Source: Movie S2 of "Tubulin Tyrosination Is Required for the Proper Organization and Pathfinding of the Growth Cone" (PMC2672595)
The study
The authors use mice lacking tubulin tyrosine ligase (TTL), the enzyme that adds the C-terminal tyrosine back onto alpha-tubulin, and examine how precerebellar neurons of the embryonic hindbrain grow their leading processes (future axons), in vivo and in culture.

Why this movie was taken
It follows a single TTL-/- neuron; Movie S1 is the wild-type counterpart. Rhombic lips of E12.5 mouse embryos were electroporated with GFP, and explants were cultured in a 3D collagen matrix facing cells that secrete the attractant Netrin-1. The signal is GFP filling electroporated neurons, shown in greyscale in a single panel. Imaging began after 2 days in vitro on an inverted microscope (20x or 40x), one image every 5 or 10 min; which interval applies here is not stated. No clock or scale bar is visible, and the side of the Netrin-1 source is not marked. The paper says the distal part of the axon is filmed; the frames do not label the bright body or the processes.

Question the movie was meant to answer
How do the shape and direction of the distal neurite change over time as a neuron without TTL grows in collagen?

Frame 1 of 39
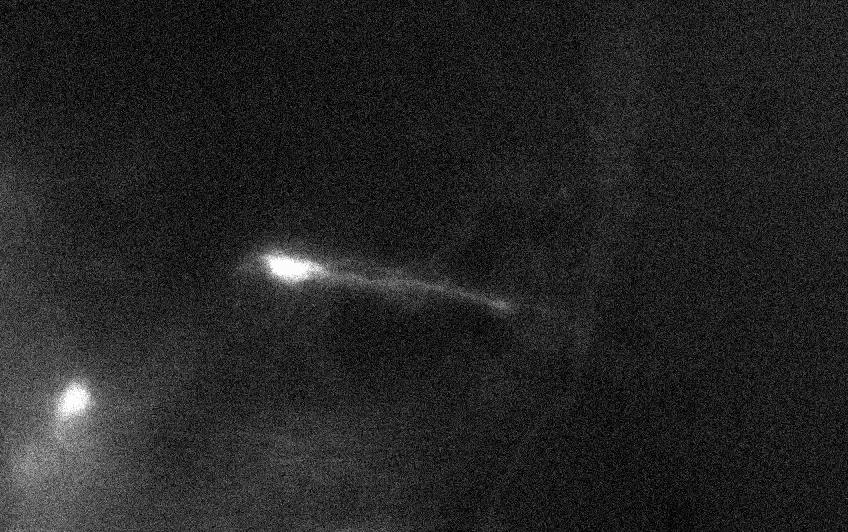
A precerebellar neuron lacking TTL is already polarised in the collagen: its GFP-filled, spindle-shaped body, most likely the soma, tapers into one dominant, nearly straight process several body lengths long. The process ends in a slightly brighter, narrow tip, probably a compact growth cone, although a faint haze beyond it could be thinner cytoplasm. A very short, dim extension leaves the opposite pole. A second GFP-positive cell sits nearer a diffuse glow that is probably the explant. Because the paper describes the distal axon, the identity of the bright body remains provisional.

In the embryo, these neurons leave the rhombic lip by extending a leading process toward Netrin-1 at the ventral midline, and the nucleus follows inside it. Actin at the growth cone explores, while microtubules enter and consolidate the chosen direction. TTL normally restores the terminal tyrosine of alpha-tubulin. Other work shows that this tyrosine helps recruit CAP-Gly plus-end proteins such as CLIP-170 and favours disassembly by kinesin-13 motors, so microtubules without it tend to be more stable and less dynamic.

The movie therefore tests whether this tip can still advance, retract, branch and turn normally. GFP reports cell shape, not microtubules, and one frame cannot show whether the process is growing.

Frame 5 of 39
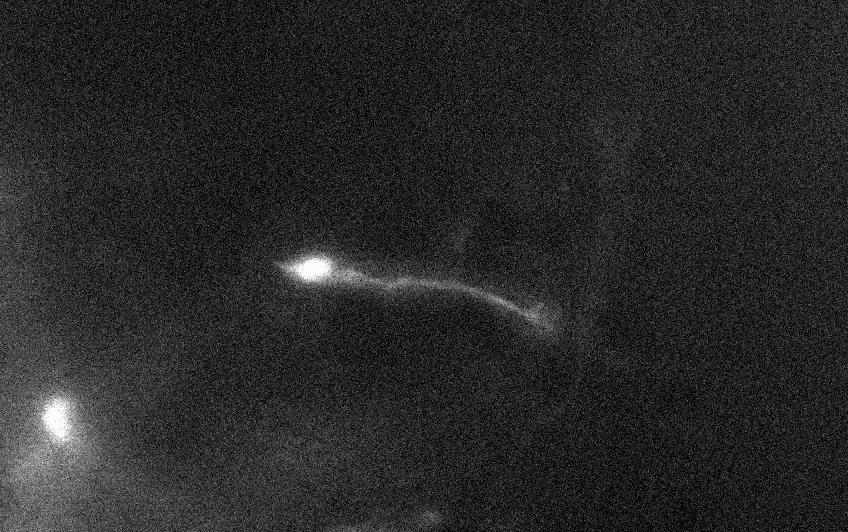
The neuron is advancing at both ends: its growth cone extends the process while the bright body follows. This supports reading the body as the soma and the process as a leading process. The tip gains ground slowly at first, then faster over the last two intervals as its narrow end opens into a small, frayed fan. That shape suggests actin-driven protrusion into the collagen, so losing TTL has not stopped this tip from exploring or advancing. The newer distal segment bends gently from the original axis, a modest turn without a lasting branch so far.

The soma moves mainly in the final interval, when its rear draws out into a short point. The nucleus is probably being pulled forward by dynein on microtubules, with actomyosin contraction helping from behind, as in other migrating neurons. The second GFP-positive cell shifts the opposite way, toward the presumed explant, so uniform stage drift cannot explain both movements. The process lengthens only slightly because the soma recovers part of the distance gained by the tip.

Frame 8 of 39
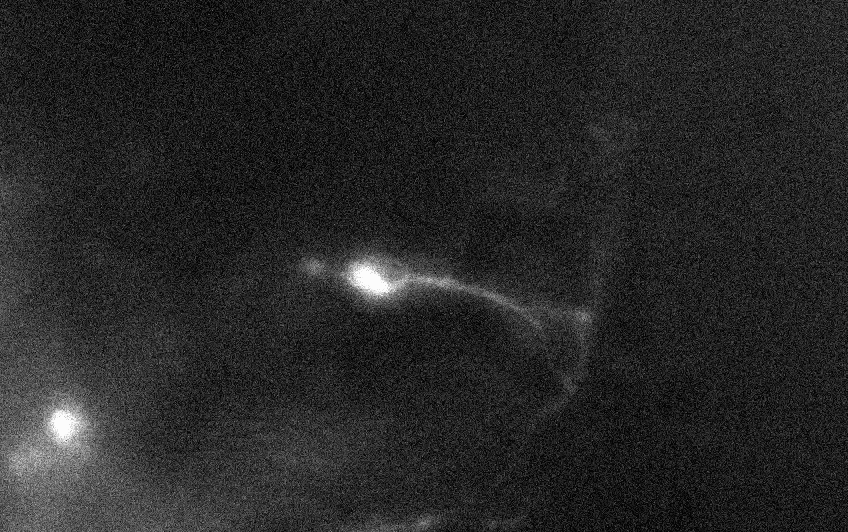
The soma is migrating in a jump while the distal process explores along more than one path. It pauses and rounds up, then stretches into the base of the leading process and advances over the last two intervals, leaving a small, dim bead near its former position. That bead is probably trailing cytoplasm still held by adhesion. The second cell barely shifts, so this advance belongs to the neuron.

The distal fork stays nearly in place, so the shaft shortens as the soma catches up. Beyond it, one thin arm extends ahead and another bends sharply sideways; both appear to meet faint strands running across the neuron's path. Probably actin protrusion produced arms that microtubules have not yet consolidated into a single direction, but no single movie can tie this to TTL loss.

Some strands were faintly visible earlier, so refocusing or another cell's neurite could contribute, and the "fan" I called the growth cone may instead have been a branch point.

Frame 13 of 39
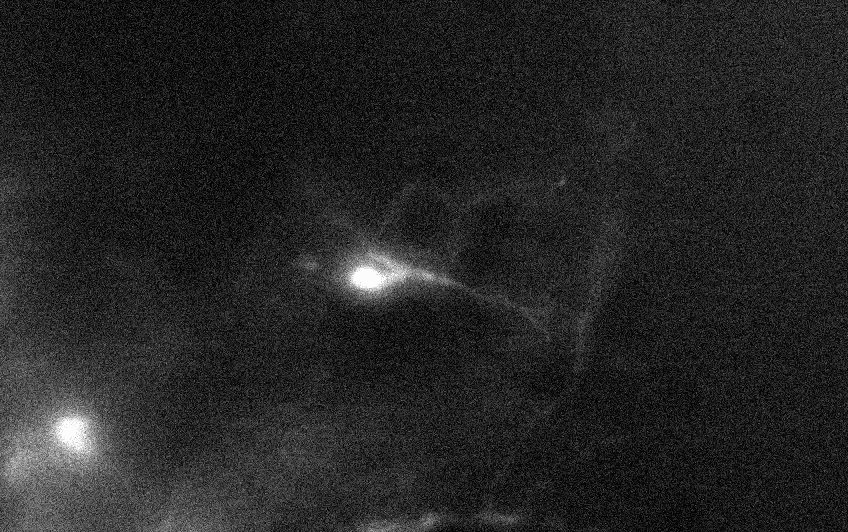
The neuron has stopped translocating and is reshaping its processes. Its soma stays almost in place while the leading process thins and dims distally, and its forward arm loses its clear link with the strand crossing its path; the other arm still ends in a fine tip. That strand persists as a long line, so it is probably another cell's neurite, and part of the sideways arm I described earlier may have belonged to it.

Meanwhile, thin extensions become visible around the soma and proximal shaft. One slants rearward from the base of the leading process, appearing gradually over the last few frames, and others reach sideways. If they are new, actin is probably opening protrusions near the cell body while the distal arms lose material. However, a bright point on one sideways strand was already faintly visible, so existing neurites coming into focus could explain some of them. The trailing bead fades without moving, which fits a remnant losing cytoplasm, though a focus change could also dim it. This is not yet a committed turn, nor evidence that TTL loss caused it.

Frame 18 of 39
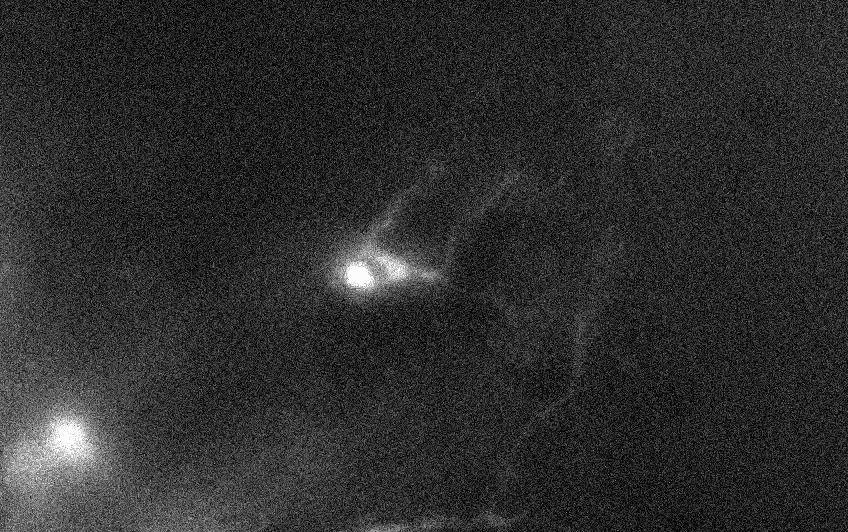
The neuron is abandoning its original leading process and redirecting growth into side branches. The distal shaft flicks its tip forward for one interval and back again, a last brief probe, while it thins; it then almost vanishes over the last two intervals, leaving a short stub. The crossing neurite nearby stays visible, so retraction or emptying of the shaft is more likely than lost focus, though a thread below detection could persist.

Meanwhile, the branch beside the soma thickens and lengthens gradually, while another becomes clearer where the stub ends. Their continuity with the cell now favours true branches over the unrelated neurites I considered earlier. The rearward extension disappears, so protrusion is selective.

Probably actomyosin pulls back the old shaft as its microtubules disassemble or withdraw, while microtubules and cytoplasm enter the favoured branches; GFP shows only the cytoplasm. Withdrawal of a leading process therefore still seems possible without TTL. The nuclear region makes no forward progress and slips back by about a third of its own width, while the trailing bead fades from view beside the soma's rear, perhaps taken back into the cell. The soma's front broadens, perhaps with returning cytoplasm.

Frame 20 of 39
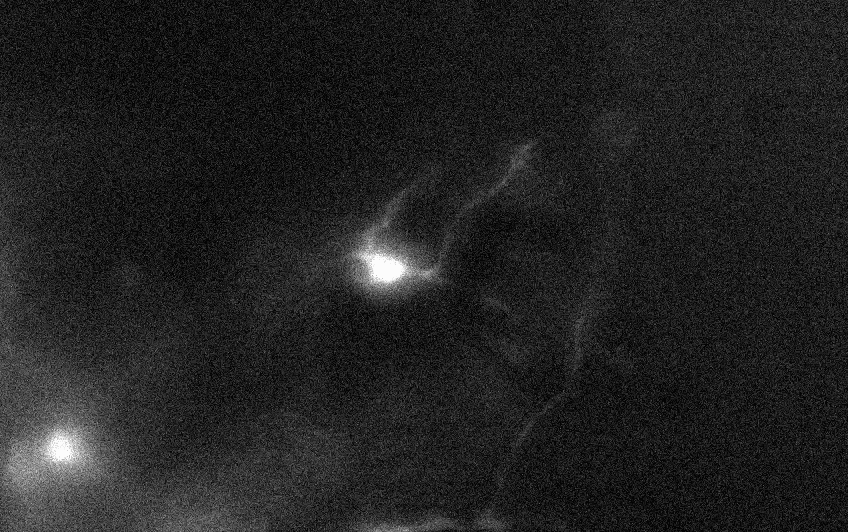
The neuron resumes translocation and commits more strongly to one side branch. The bright round part of the soma, probably the nuclear region, begins merging with the swelling ahead of it and then occupies that space by the last frame, with most of the shift in the final interval. The broadened front I attributed to returning cytoplasm now looks more like the dilation that precedes nuclear movement in other migrating neurons, where the centrosome and microtubules help draw the nucleus forward.

The branch at the stub's end brightens and lengthens, its tip swelling into a probable growth cone, so the stub and branch now form one sharply bent leading process. The branch beside the soma fades toward its tip, and the advancing soma leaves its base at the rear. This neuron thus seems to turn by replacing its tip with a side branch. A faint segment along the old path may be a remnant of the original shaft or another neurite.

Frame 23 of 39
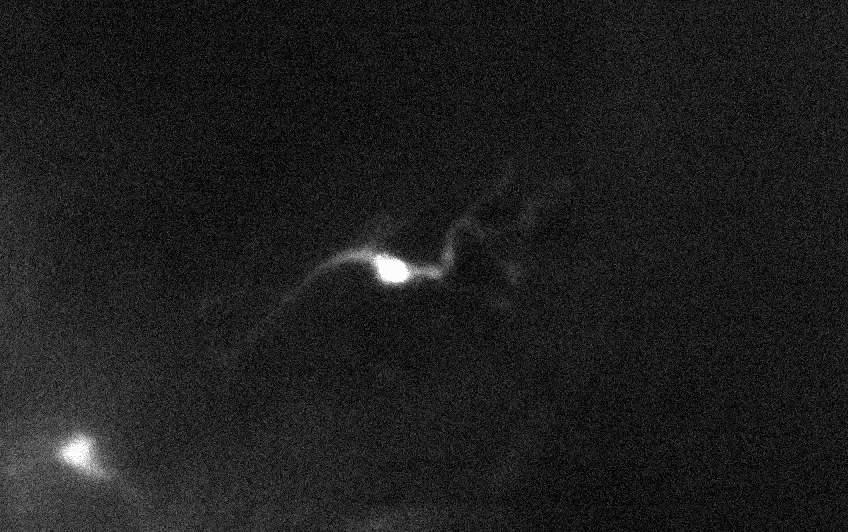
The neuron keeps extending its sharply bent leading process while the soma pauses; it now appears bipolar, with a long, curved process trailing toward the presumed explant. This process is unlikely to have grown in one interval: a faint haze already followed much of its course. In the last frame the second cell also sharpens and shows a process while the crossing neurite vanishes, so a focus shift probably revealed it.

Over the first two intervals, the leading branch's swollen tip narrows to a thin point and advances by a little under half a soma length, turning further from the original axis. Its growth cone is therefore still moving, probably by actin protrusion, while the nucleus waits. In the last frame the far end of this branch is too faint to say whether it shortened or left focus. The branch beside the soma dims, perhaps retracting, then blurs with the focus shift. Beyond the bend, a second arm now appears, but whether it is a new fork is uncertain.

The crossing neurite was a weak focus control because it lies at another depth; the old shaft's retraction and the rearward extension's loss are therefore less certain than I stated.

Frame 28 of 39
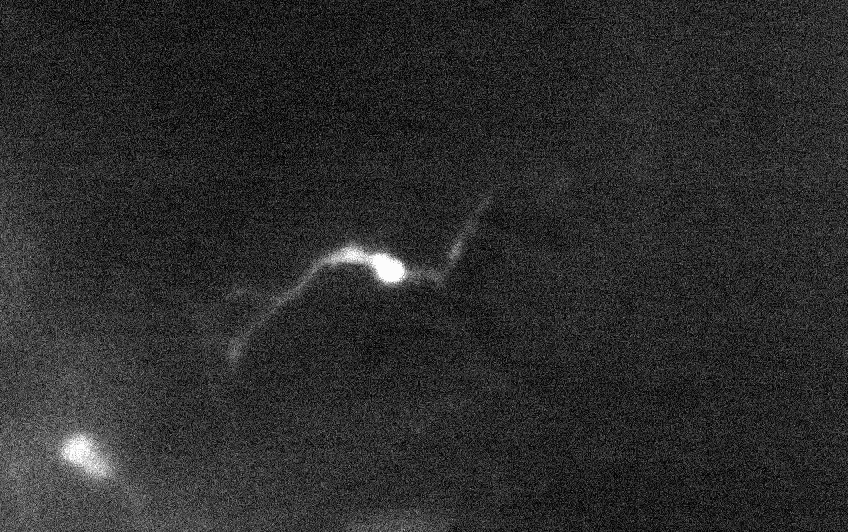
The neuron appears to be reversing polarity. Its explant-facing process gains cytoplasm while its bent leading process loses it. The rear process thickens progressively, and a swelling brightens where it meets the soma, resembling the dilation seen earlier before translocation. The nuclear region has barely moved, so reversal of the cell body is not yet established.

The rear process first explores with two fine arms, then its side arm shortens and the thin tip fades, leaving a blunt, swollen end that is probably a growth cone. Ahead of the soma, the fork loses its second arm, the distal bend straightens and the proximal segment dims last. The second cell stays similarly sharp, making these opposite changes hard to attribute to focus alone. Probably microtubules and cytoplasm are being redistributed between the poles as contraction withdraws weaker arms.

My earlier "commitment" to the side branch was premature. A thin thread along the old path, visible before fading here, suggests the original shaft had not fully disappeared.

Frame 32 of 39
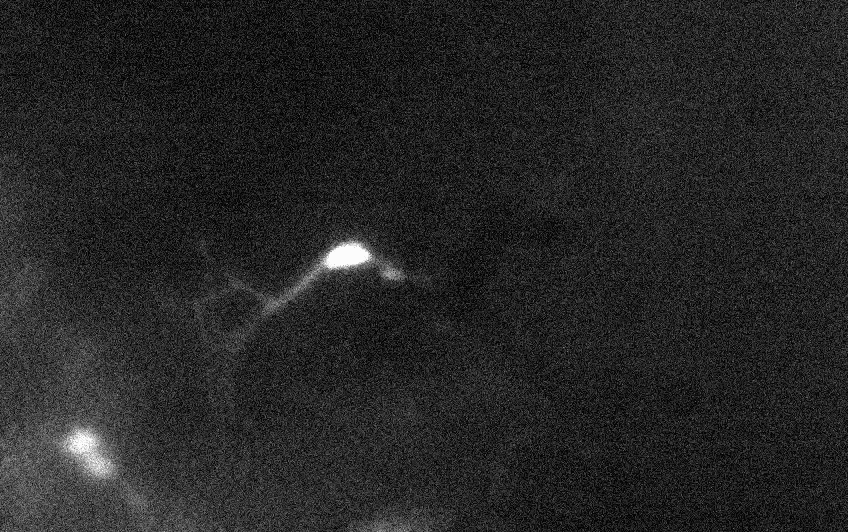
The neuron has now reversed polarity: its soma moves into the explant-facing process, which becomes the leading process. For two intervals the nuclear region stays put behind the swelling. It then stretches through it in one interval and rounds up where the swelling had been, about one soma length back. This confirms the swelling as a dilation preceding translocation, probably with microtubule motors drawing the nucleus in and actomyosin pushing from behind. A dim bead stays at the old soma site, like the remnant left after the first jump.

The former leading process shortens from its tip before the soma moves, then fades to a trace, so withdrawal precedes the jump. Meanwhile the new leading process loses its swollen end, extends faint threads beyond it, and spreads into a fork of curving arms, one strengthening near its base. The side arm I thought was being lost thus persisted or regrew. Without TTL this neuron can still retract and move its nucleus, but its direction is unstable; only comparison with wild type can tie that to TTL.

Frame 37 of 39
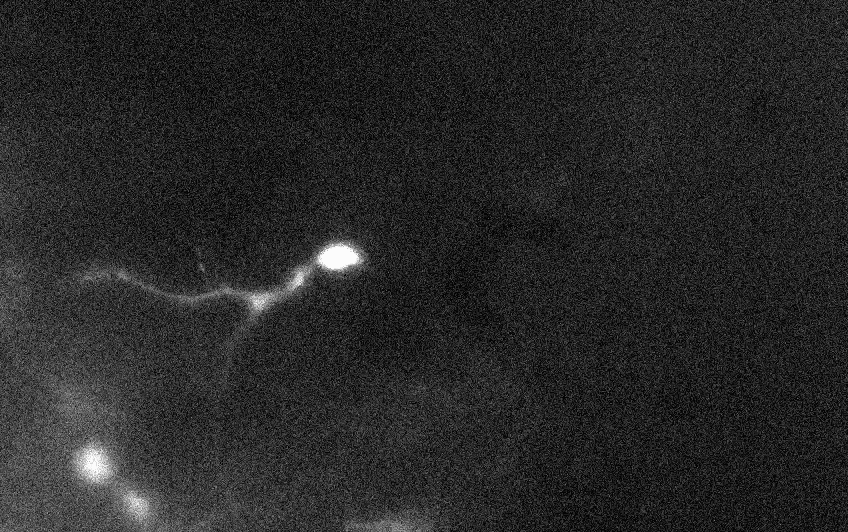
The neuron resolves its fork by filling one arm and letting the others decline. At the start the middle arm splits into fine threads, one turning back toward the second cell. That thread fades while another, perhaps already faintly present, lengthens in every later interval behind a frayed tip, probably a growth cone. Its shaft becomes continuous and brighter as the sibling twig thins to a trace and the original distal continuation dims. Such opposite changes at one fork are difficult to explain by focus alone. Probably microtubules have entered and stabilised the winning arm, carrying cytoplasm with them, while actomyosin withdraws the rest.

The soma creeps forward only slightly and rounds up, but a swelling gathers just ahead of it in the last two intervals, as happened before earlier jumps. Behind it, the bead thins to a short tail and disappears, so what I called a remnant was probably an attached trailing process being reabsorbed. Without TTL, this neuron again turns by selecting a branch.

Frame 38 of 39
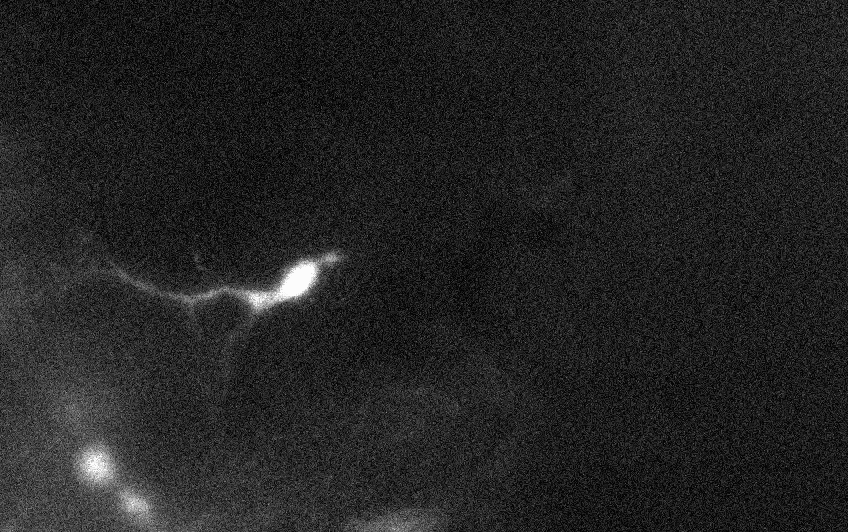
The soma makes another nucleokinetic jump, and the swelling that gathered ahead of it again predicted the move. In one interval the nuclear region advances about one soma length into the swelling's place and elongates along the base of the leading process. The fork just ahead hardly moves, so the shaft between them shortens: the soma is catching up with an anchored process, probably drawn by microtubule motors and pushed by rear actomyosin. A short, beaded process stays attached near the old soma site, which supports reading the earlier bead as trailing cytoplasm.

Meanwhile, the favoured arm remains filled near its base, but its frayed tip dims and now points along a different line, with no clear net advance. A faint side twig appears partway along its shaft, and the declining arm persists as a trace. Probably actin is still opening alternative paths, so the branch choice I described as resolved is only provisional.

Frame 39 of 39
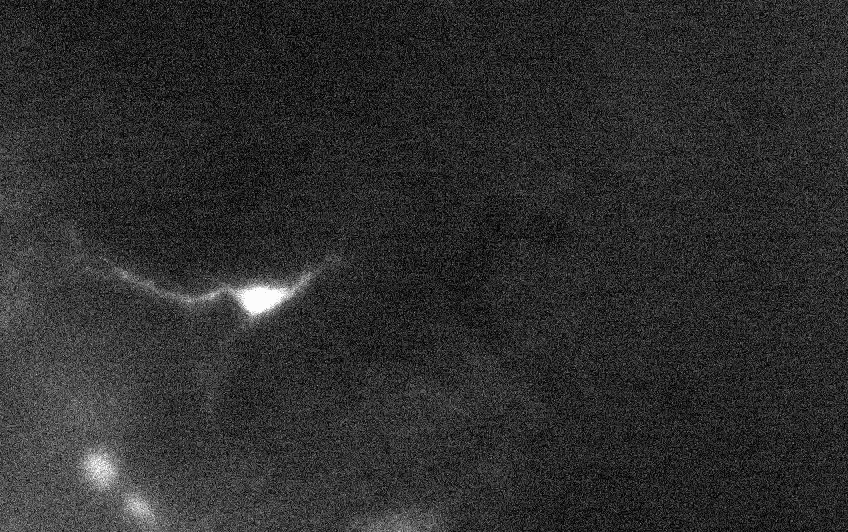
The soma jumps again without pausing, moving about one soma length into the swelling at the fork, where frame 38 showed only the dilated base of the leading process. The leading shaft beyond the fork keeps its curve and position, so the cell body is again moving along an anchored process, probably drawn by microtubule motors with actomyosin contraction behind. The rear process is stretched rather than retracted: its far end stays near the same site while its bead thins, as expected if adhesion holds it and cytoplasm drains forward.

The soma is now triangular, with corners facing the leading shaft, the rear process and the faint declining arm, probably reflecting tension at the branch point. The distal tip makes no clear advance. The small side twigs fade, but higher background could hide them.

Over the movie, this TTL-/- neuron retracts, reverses and moves its nucleus, turning mainly by exchanging branches. Whether that is abnormal requires wild-type comparison.

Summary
This TTL-/- precerebellar neuron migrates by exploring with processes, filling one with cytoplasm, then moving its soma into it in jumps. Actin probably drives the exploration, microtubules the consolidation and, with actomyosin, the nuclear movement; GFP shows only shape. Times are given for 5/10 min intervals; the clocks in wild-type Movies S1 and S3 run at about 10 min per frame, which makes 10 min more likely here but does not prove it.

The neuron begins with one nearly straight leading process, whose tip advances by frame 5 (20/40 min); the soma jumps by frame 8 (35/70 min). By frame 18 (85/170 min) the old shaft is a short stub with little visible beyond it, although a thin segment on its line shows again in frame 19. By frame 20 (95/190 min) a side branch has become the sharply bent leading process, and its tip is still advancing in frame 22 (105/210 min). An explant-facing process is clear in frame 23 (110/220 min) and thickens by frame 28 (135/270 min) while the bent one fades. The soma reverses into it by frame 32 (155/310 min). One arm of a new fork then fills by frame 37 (180/360 min), and two more jumps bring the soma to that fork by frame 39 (190/380 min).

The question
Partly answered. The neurite's shape and direction are unstable: it starts almost straight (frame 1), thins and forks (frames 8–13), is replaced by a sharply bent branch (frames 18–23), gives way to an opposite process (frames 28–32), then forks and selects an arm again (frames 32–39). The largest turns come from exchanging branches or poles rather than steady steering of one tip. Retraction remains possible without TTL, most clearly in frames 28–31, although focus shifts weaken some cases, especially before frame 23. In Movie S1 the wild-type neurite extends behind one broad growth cone, bends once, stalls after about 4 h and keeps the same path to 9 h 50 min, without reversing or replacing itself with a branch. The wild-type tip in Movie S3 also keeps one main path, and the TTL-/- tip in Movie S4 forks repeatedly. The contrast suggests that losing TTL makes direction less stable, but with one cell per movie and different stages filmed it remains a suggestion. Nothing can be related to Netrin-1 here, because the source is unmarked. The bright body behaves as a soma, so the neurite is best called a leading process.

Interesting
First, a swelling forms ahead of the soma before several jumps (frames 18–20, 28–32, 36–39), though none is distinct before the first. It can last for several frames before the nucleus moves. In cortical interneurons the centrosome enters such a swelling before nucleokinesis (PMC7642122), so the swelling here could hold it and organise nuclear pulling, and nucleokinesis may survive TTL loss. I am fairly confident of the sequence, not the mechanism. Image nuclear and centrosomal markers in both genotypes, with dynein or myosin II inhibited.

Second, the old leading process withdraws before the soma reverses. The bases of the two processes are about equally bright until frame 25, the rear one is about twice as bright by frame 27 and more than three times by frame 28, and the nucleus moves only in frame 31. Competition between poles for microtubules or cytoplasm could set polarity. Reversal is clear; competition is a guess. Image EB3 comets with a GFP-independent volume marker, ablate one process, and count reversals in wild-type, TTL-/- and TTL-rescued neurons with the Netrin-1 source marked.

Third, the second cell may repeat the first pattern. It carries a lobe at the base of its process in frames 28–32; by frame 36 its body has shifted toward that site, and a new swelling more than one soma length ahead brightens in frames 34–37, so that it looks like two separate bodies in frame 39. Migration with a swelling ahead fits this better than division, but an overlapping cell is possible and confidence is low because it is blurred. Confocal z-stacks with nuclear and membrane markers would distinguish these.

